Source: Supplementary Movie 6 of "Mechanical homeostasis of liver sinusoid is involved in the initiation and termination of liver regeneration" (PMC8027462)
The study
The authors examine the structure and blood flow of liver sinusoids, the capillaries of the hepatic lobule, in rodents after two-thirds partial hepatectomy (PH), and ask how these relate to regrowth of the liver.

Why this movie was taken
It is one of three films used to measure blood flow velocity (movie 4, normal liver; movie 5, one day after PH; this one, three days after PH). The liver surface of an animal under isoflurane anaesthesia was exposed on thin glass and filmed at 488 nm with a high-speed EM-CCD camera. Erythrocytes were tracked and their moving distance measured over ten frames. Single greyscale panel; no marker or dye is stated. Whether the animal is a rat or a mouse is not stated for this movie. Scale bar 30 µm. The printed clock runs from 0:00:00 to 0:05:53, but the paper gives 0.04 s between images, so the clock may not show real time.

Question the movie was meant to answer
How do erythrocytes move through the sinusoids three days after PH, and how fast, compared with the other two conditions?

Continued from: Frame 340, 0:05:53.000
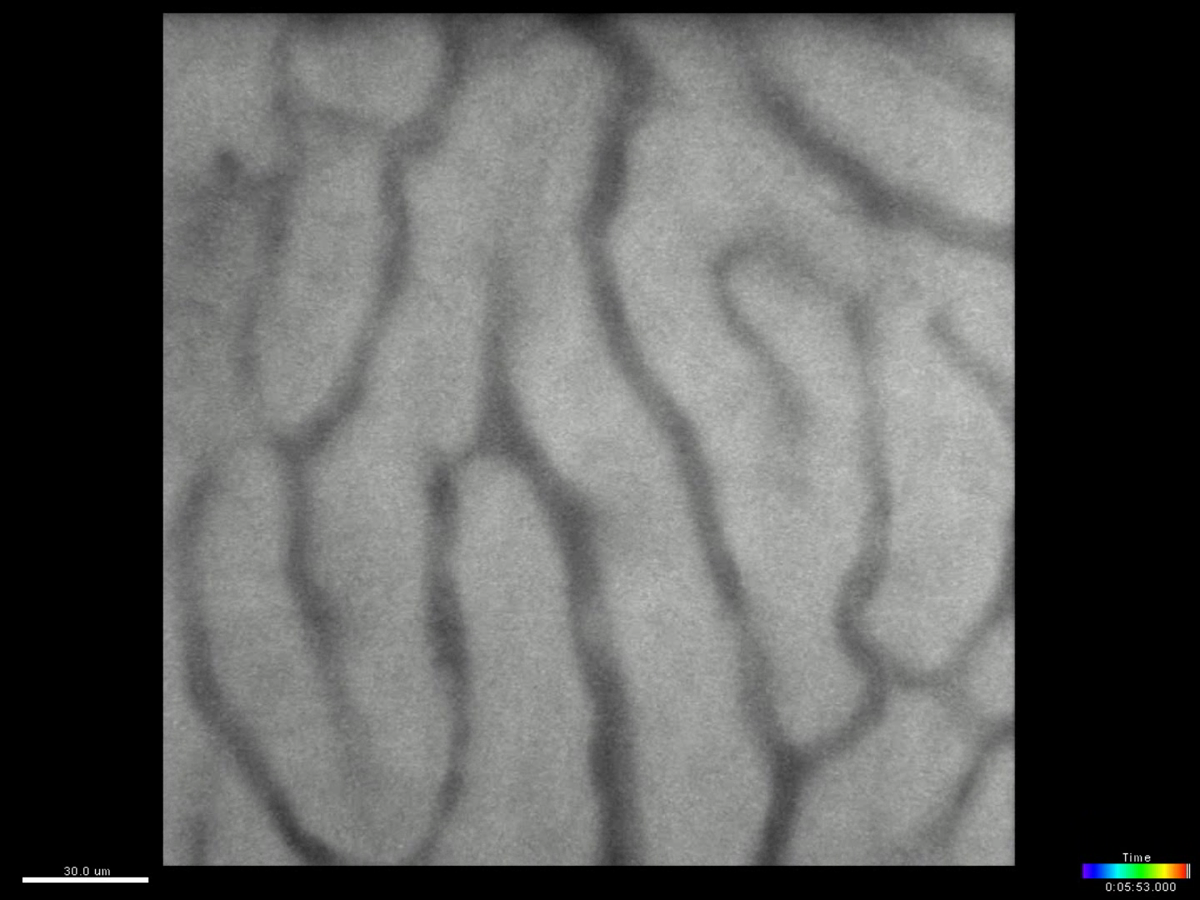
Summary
Sinusoids carry erythrocytes between hepatocyte plates. Haemoglobin absorption at 488 nm probably makes the columns dark. Three days after hepatectomy, this remnant has a connected, perfused network of forks, loops and cross-links, mostly 7–11 µm wide including blur. Its branch layout is the same at 0:00:00 and 0:05:53, so the movie shows circulation, not growth. At 0.04 s per image it lasts about 14 s.

Three times, starting near 0:00:42, 0:02:28 and 0:04:20, the liver slid as one block, by up to about 105 µm, and returned, probably with breathing. Vessels that faded then came back filled, so defocus explains most of that loss.

Between breaths, pale gaps and red-cell clusters travel along each lumen in a constant direction. Blood runs through the narrowed limb to the central fork and leaves mainly by the stem. The Y-junction's trunk feeds both the long sinusoid and the cross-link. One branch stalls near the end.

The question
The movie answers this for how erythrocytes move and, with tissue motion subtracted, for how fast. Red cells travel in dense columns broken by gaps. At 0.04 s per image they move at about 0.3 mm/s in the narrowed limb, 0.2–0.25 mm/s in the long sinusoid and 0.18–0.2 mm/s in the cross-link. Slow routes coexist with these: about 0.1 mm/s in the far part of the fork's other limb and 0.05 mm/s in the link. Clear examples are the gap that crosses the narrowed limb (about 0:01:53–0:02:03, 0.26 mm/s) and the one that crosses the long sinusoid (0:03:58–0:04:13, 0.25 mm/s).

Measured in the same way, five sinusoids in movie 5 (one day) run at about 0.31–0.45 mm/s. In movie 4 (normal), two sinusoids with clear tracks give about 0.1 mm/s if its displayed images are also 0.04 s apart, which I could not confirm. Day three thus appears slower than day one and faster than normal, as the authors' movie legend states. These are a few vessels from one field each. In the normal film single red cells stand out, whereas here the columns are mostly continuous, which denser packing, faster flow or lower magnification could each explain.

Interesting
1. The central fork delivers red cells unevenly: the stem stays well supplied while the slow link empties and refills. Red cells favouring the faster daughter branch, as in artificial capillary networks (PMC5114676), would explain this. I am confident of the intermittence and direction, less of the cause. Labelled erythrocytes plus a plasma dye would separate skimming from tilt.

2. A branch draining into the wide sinusoid stalls for about 0.5 s from near 0:05:41, with a blunt red-cell column behind a pale stretch. I am confident that red cells stop; a lodged leukocyte is a guess. Leukocyte labelling would test it.

3. The narrowed limb pales at one tissue position throughout, yet gaps cross it without stopping. A Kupffer cell, a swollen endothelial cell or a stellate cell's grip could narrow the lumen. I am moderately sure of the site, but no such cell is visible. Confocal imaging with markers for these cells and the lumen would test it.

4. Hepatocyte tissue 20–40 µm wide separates the sinusoids. In rodents, hepatocytes divide before endothelium expands (PMC8347197), which can leave poorly vascularised clusters; this may be such a stage. I am unsure, because cell borders and deeper vessels are unseen. Three-dimensional imaging of membranes and endothelium would count cells per plate.

